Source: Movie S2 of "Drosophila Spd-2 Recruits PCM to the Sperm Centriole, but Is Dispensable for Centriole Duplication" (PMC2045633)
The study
The authors study DSpd-2, the Drosophila counterpart of the worm centrosome protein SPD-2. They ask whether flies need it for centriole duplication and for recruiting pericentriolar material (PCM), the material around centrioles that nucleates microtubules. They compare wild-type and DSpd-2 mutant larval brain cells, spermatocytes and early embryos.

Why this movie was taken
It is the wild-type control for live imaging of mitosis; a matching movie shows a DSpd-2 mutant cell. It films a neuroblast of a third-instar larval brain expressing GFP-α-tubulin, which labels microtubules. Single greyscale panel, brighter meaning more GFP-α-tubulin; there is no DNA or centriole marker. The cell is already in mitosis at the start, just before nuclear envelope breakdown. Other cells are also in view. One frame every 30 s, 22 frames (about 10.5 min); played at 10 frames per second. No clock or scale bar is visible in the frames checked. Genotype is taken from the caption and file order, not from a label.

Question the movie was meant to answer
How are microtubules organised around the centrosomes and in the spindle of a wild-type neuroblast, and how does the cell divide?

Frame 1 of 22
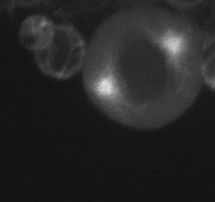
This larval brain neuroblast, a stem cell, is in late prophase, with its spindle poles in place before the spindle exists. Its two centrosomes already sit on opposite sides of the nucleus, each at the centre of a dense aster of GFP-α-tubulin. The nucleus stands out as a dark region because its envelope still holds tubulin back, so microtubules cannot yet reach the chromosomes, which are unlabelled. The exclusion is only partial: the nuclear signal is about 60% of the cytoplasm's. In the matching mutant cell it stays near a quarter, then rises to about 40% in the last frame before breakdown, so this envelope may already be leaking, though out-of-focus light could add to the signal. Fainter microtubule bundles fan from both asters along the nuclear surface, while the remaining cytoplasm has a diffuse signal, probably mostly unpolymerised tubulin.

In fly cells generally, centrioles gather PCM as mitosis approaches, and its γ-tubulin complexes nucleate microtubules. Two strong asters therefore suggest that both centrosomes have matured, although neither centrioles nor PCM is seen directly. The wild-type cell sets the standard for asking whether losing DSpd-2 weakens this centrosomal nucleation and what that does to the spindle.

Neuroblasts normally divide unequally, renewing themselves and budding off a small ganglion mother cell. Both asters are strong here, and the cell is still round, so the future daughter sides cannot be told apart. The much smaller neighbours, perhaps neuroblast progeny, have microtubules in a peripheral meshwork without such large asters, as expected of non-mitotic cells.

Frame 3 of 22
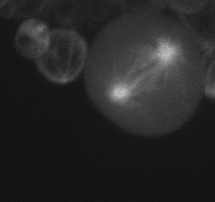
The neuroblast has entered prometaphase and started building its spindle. The nuclear barrier failed within the first 30 s: GFP-α-tubulin flooded the formerly dark nucleus until it was brighter than the surrounding cytoplasm, and the first short microtubules pushed inward from both asters. Tubulin therefore gathers where the spindle will form rather than merely evening out, as in worm oocytes, where soluble tubulin concentrates in the nuclear volume during breakdown (PMC11222656). By a minute, bundles span the space between the asters. Centrosomal microtubules can now reach the chromosomes, although attachment cannot be seen without a DNA or kinetochore marker. In fly cells, breakdown is often partial, with membrane remnants around the spindle, so "permeable" is safer than "gone".

The two poles have moved about a quarter closer together. Probably the nucleus no longer holds them apart, while microtubule cross-linking motors and chromosome attachments draw them inward; some spindle tilt could exaggerate this.

Microtubules still radiate mainly from the two centrosomes, so these appear to lead assembly, though a chromosome contribution is not excluded. One aster now looks more compact, but focus could explain that, so it does not yet mark the future small daughter's side.

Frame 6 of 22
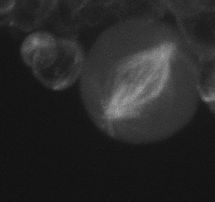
The neuroblast has turned two linked asters into a bipolar spindle within 90 s, and is probably in mid to late prometaphase. Bundles joined the poles along one side first, then filled out into a broad spindle tapering to both centrosomes. The poles reversed their earlier approach and are now about 40% farther apart, with most of the gain in the first minute. Sliding of overlapping antiparallel microtubules, by kinesin-5 in other fly spindles, is a likely driver; cortical pulling or levelling of a tilted spindle could contribute.

As the spindle filled, the intense asters faded, so polymer probably shifted from free astral arrays into spindle bundles, though focus may exaggerate the loss. One astral bundle still reaches from a pole to the nearby cortex. The thickest bundles may include kinetochore fibres, and the darker gaps between them may hold chromosomes.

The spindle lies roughly centred, with similar halves, so no daughter asymmetry shows yet.

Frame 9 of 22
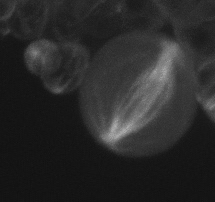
The neuroblast has drawn its spindle into a narrower, tighter array that now nearly spans the cell, and probably passed through metaphase. Over 90 s the poles moved about another quarter apart, with the largest step in the first 30 s, until each lay close to the cortex. Continued antiparallel sliding could push them outward, while cortical dynein, known to pull on astral microtubules in other fly neuroblasts, could help anchor and align them. The axis turned by only about 7°, so this is mostly elongation.

In the last 30 s the bundles have begun to splay: short, dense ones cluster near each pole, while finer fibres cross a dimmer middle. This could be early anaphase, with kinetochore fibres shortening as chromatids move poleward, but refocusing could look similar, and chromosomes are unlabelled. Persistent fine astral fibres run from one centrosome along the nearby cortex. The cell is still round and the spindle central, so neither furrow nor daughter asymmetry has appeared.

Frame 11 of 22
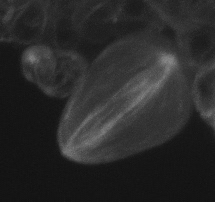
The neuroblast is now in anaphase B, stretching its spindle and itself, which strengthens the earlier tentative reading. The poles separate by nearly a third in 60 s, most of it in the last 30 s, as the round cell becomes elongated. The short, dense bundles near the poles are gone by the first 30 s, leaving longer bundles around a dimmer core. Probably kinetochore fibres have shortened with the unlabelled chromatids while interpolar microtubules persist and slide apart; in other fly cells, kinesin-5 drives such sliding.

The growth is one-sided: the pole facing away from the brain tissue advances with its cortex, while the opposite pole shifts slightly inward and the axis turns by more than 10°. Resistance from neighbours could explain this, as could uneven cortical relaxation; in fly neuroblasts myosin clears the apical cortex first, at anaphase onset (PMC5680339), though polarity is unmarked here. Astral fibres still line the cortex by the advancing pole. The free end tapers and the flanks flatten, but no furrow has ingressed, so daughter sizes remain undecided.

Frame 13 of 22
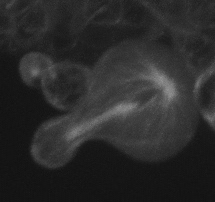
The neuroblast is now in cytokinesis and dividing unequally. Within 30 s it pinches its free end into a finger-like lobe, and by 60 s a deep furrow separates this lobe from a rounded one more than twice as wide. By size, the small lobe should become the ganglion mother cell and the large one the renewed neuroblast. The free end is therefore probably basal, which weakens my earlier suggestion that apical relaxation drove its advance.

The spindle midzone gathers into one dense bundle through the neck. Elongation is nearly over: the small lobe's pole can no longer be picked out, but the distance from the retained aster to that lobe's far end grows by only a few percent. Antiparallel cross-linkers and kinesin-6 probably bundle the midzone microtubules and help signal RhoA-driven actomyosin contraction, with the closing ring squeezing them together.

The large lobe keeps a strong aster, spreading into a crescent beside a dark gap that may hold chromatids, while the small lobe's aster fades. In other fly neuroblasts, the retained centrosome nucleates more microtubules; focus could exaggerate the difference.

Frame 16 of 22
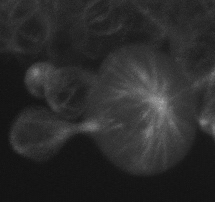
The neuroblast is in late cytokinesis, turning its spindle remnant into a midbody-like bridge while rebuilding an interphase-style microtubule array. Over 90 s the neck narrows to a thin stalk. By 30 s the midzone bundle has split into two dense segments flanking a dimmer constriction, and it then shortens to little more than half its former length, with the neuroblast-side segment remaining brightest. The closing ring probably compacts the antiparallel overlap while fibres outside it depolymerise. Cytoplasm remains continuous as far as this plane shows, so abscission is not established.

The retained centrosome's crescent opens into a broad aster whose long fibres spread through the renewed neuroblast toward its cortex. Falling Cdk1 activity generally lets microtubules grow longer and more stable. A dim region between aster and bridge may be the reforming nucleus.

The probable ganglion mother cell swings around the neck and keeps mostly peripheral microtubules around a dark, probably nuclear, interior. It shows no comparable aster, which supports unequal centrosome activity, although its centrosome could lie out of focus.

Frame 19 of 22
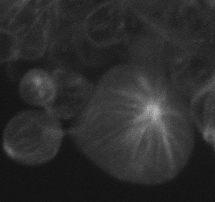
The neuroblast is dismantling most of the bridge microtubules but remains in contact with its probable ganglion mother cell. The neuroblast-side bundle thins by 30 s, is a dim stub by 60 s, and by 90 s is no brighter than the cytoplasm, leaving only a faint point of contact. This fits late midbody compaction and depolymerisation, though focus may add to the loss and abscission is still not shown.

The neuroblast's cortex becomes briefly unstable. At 30 s a broad bulge pushes out on the side away from the bridge, at the free surface, and is reabsorbed within the next minute; by 90 s a fainter dome has appeared on the side facing the brain tissue. Both carry cytoplasmic tubulin but few microtubules, so they are probably pressure-driven blebs through locally weakened cortex rather than microtubule-led growth, although cortical tension is not reported here.

The retained aster draws into a compact focus whose core brightens by about a sixth while fewer separate bundles reach the cortex. This argues against the centrosome simply losing its nucleating material and fits other neuroblasts, where the retained daughter centrosome keeps PCM and microtubule nucleation after mitotic exit (PMC10074082); focus could contribute. Fibres now cross the dim region I called a possible nucleus, which weakens that reading.

The small daughter rounds up, with fine curved fibres and a bright patch at its cortex opposite the bridge, possibly a weak centrosome.

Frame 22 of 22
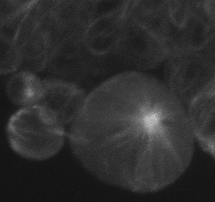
The neuroblast is settling into interphase as a round cell with one dominant centrosome, still linked to its much smaller daughter. Its tapered side next to the bridge rounds out within 30-60 s, and the brief bulge facing the brain tissue withdraws, probably as cortical tension evens out. The aster keeps a strong, still slightly brightening core while its long fibres become fewer and fainter, suggesting less astral polymer but continued nucleation. In other fly neuroblasts, the retained centrosome stays active through interphase, tethered near the apical cortex, and helps align the next spindle (PMC10074082). Here it lies about a third of the cell radius off centre, away from the bridge, which fits the side but does not show cortical attachment.

Thin bundles reappear on both sides of the contact at 30 s and at the end, so some bridge microtubules persist, although those on the neuroblast side remain far dimmer than the earlier midbody bundle. Most of that bundle has therefore gone, but abscission remains unproven.

In the daughter, the compact patch opposite the bridge spreads along the cortex into a crescent around a dark, probably nuclear, interior. This suggests a peripheral microtubule array and makes a single focused centrosome less likely, though fine fibres still fan from the patch for the first minute, so a weak one remains possible.

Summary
A wild-type neuroblast uses two centrosomes to build a spindle, then divides into unequal daughters. In late prophase (0 min), two strong asters flank a nucleus that still partly excludes tubulin. Tubulin enters and exceeds the cytoplasmic level by 0.5 min, and microtubules from both asters bridge the nuclear region by 1 min. The poles first approach by about a quarter, then separate as a bipolar spindle fills out by 2.5 min. The spindle nearly spans the cell at 4 min, with anaphase probably beginning. By 5 min, spindle and cell elongate, probably through sliding of interpolar microtubules. Furrowing starts at about 5.5 min and is deep by 6 min, cutting off a small lobe, the probable ganglion mother cell. The midzone compacts into a midbody-like bridge by 7.5 min, while the larger cell, the renewed neuroblast, builds a broad aster. Most bridge microtubules then go, and the neuroblast bulges briefly on two sides (8-9.5 min). By 10.5 min its aster has fewer long fibres but a compact, brighter core. The small daughter has peripheral microtubules, and thin bundles still meet at the bridge contact, so abscission is unproven.

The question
The movie answers this clearly for microtubules and division, but only partly for centrosomes. Two focused asters precede the spindle (frame 1), and microtubules extend from them into the nuclear region (frames 2-3). They become the poles of a bipolar spindle with some astral fibres (frames 6-9). The cell elongates (frames 10-11), furrows unequally (frames 12-13) and forms a bridge (frames 14-16). Centrosomes therefore appear to lead assembly, though chromosome-driven nucleation is not excluded. Centrioles, PCM and chromosomes are unlabelled, so duplication, PCM recruitment and exact anaphase onset cannot be judged. A single control cell cannot show what DSpd-2 does; that needs the mutant comparison.

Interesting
1. The two asters start similarly strong, with the future small daughter's slightly brighter (frame 1), but the order reverses: the neuroblast-side pole is brighter in frame 11, and only the neuroblast has a dominant aster in frames 16-22, its core brightening from frame 16 on. This could mean unequal PCM retention, as reported for the neuroblast's daughter centrosome (PMC10074082). I am fairly confident of the difference, less of its cause, because focus contributes. Test with z-stacks of labelled centrioles and γ-tubulin.

2. Elongation favours the free, future small-daughter end (frames 9-11), although fly neuroblasts generally expand more apically than basally (PMC5680339). The neuroblast later bulges on the side away from the bridge (frame 17), then toward the brain tissue (frames 19-20). Cortical tension may relax locally, or neighbours may resist expansion. Confidence is moderate for the shape changes, low for mechanism. Image myosin with a polarity marker, and compare isolated neuroblasts.

3. The new daughter swings around the neck and settles against two small cells that may be earlier progeny (frames 13-22). Adhesion could keep siblings clustered, and the daughter's final position may matter, because larval neuroblasts align their next division with their last-born daughter (PMC6138640). Confidence is low, since the small cells' lineage is unknown. Test by tracing the lineage through successive divisions and disrupting cadherin adhesion.

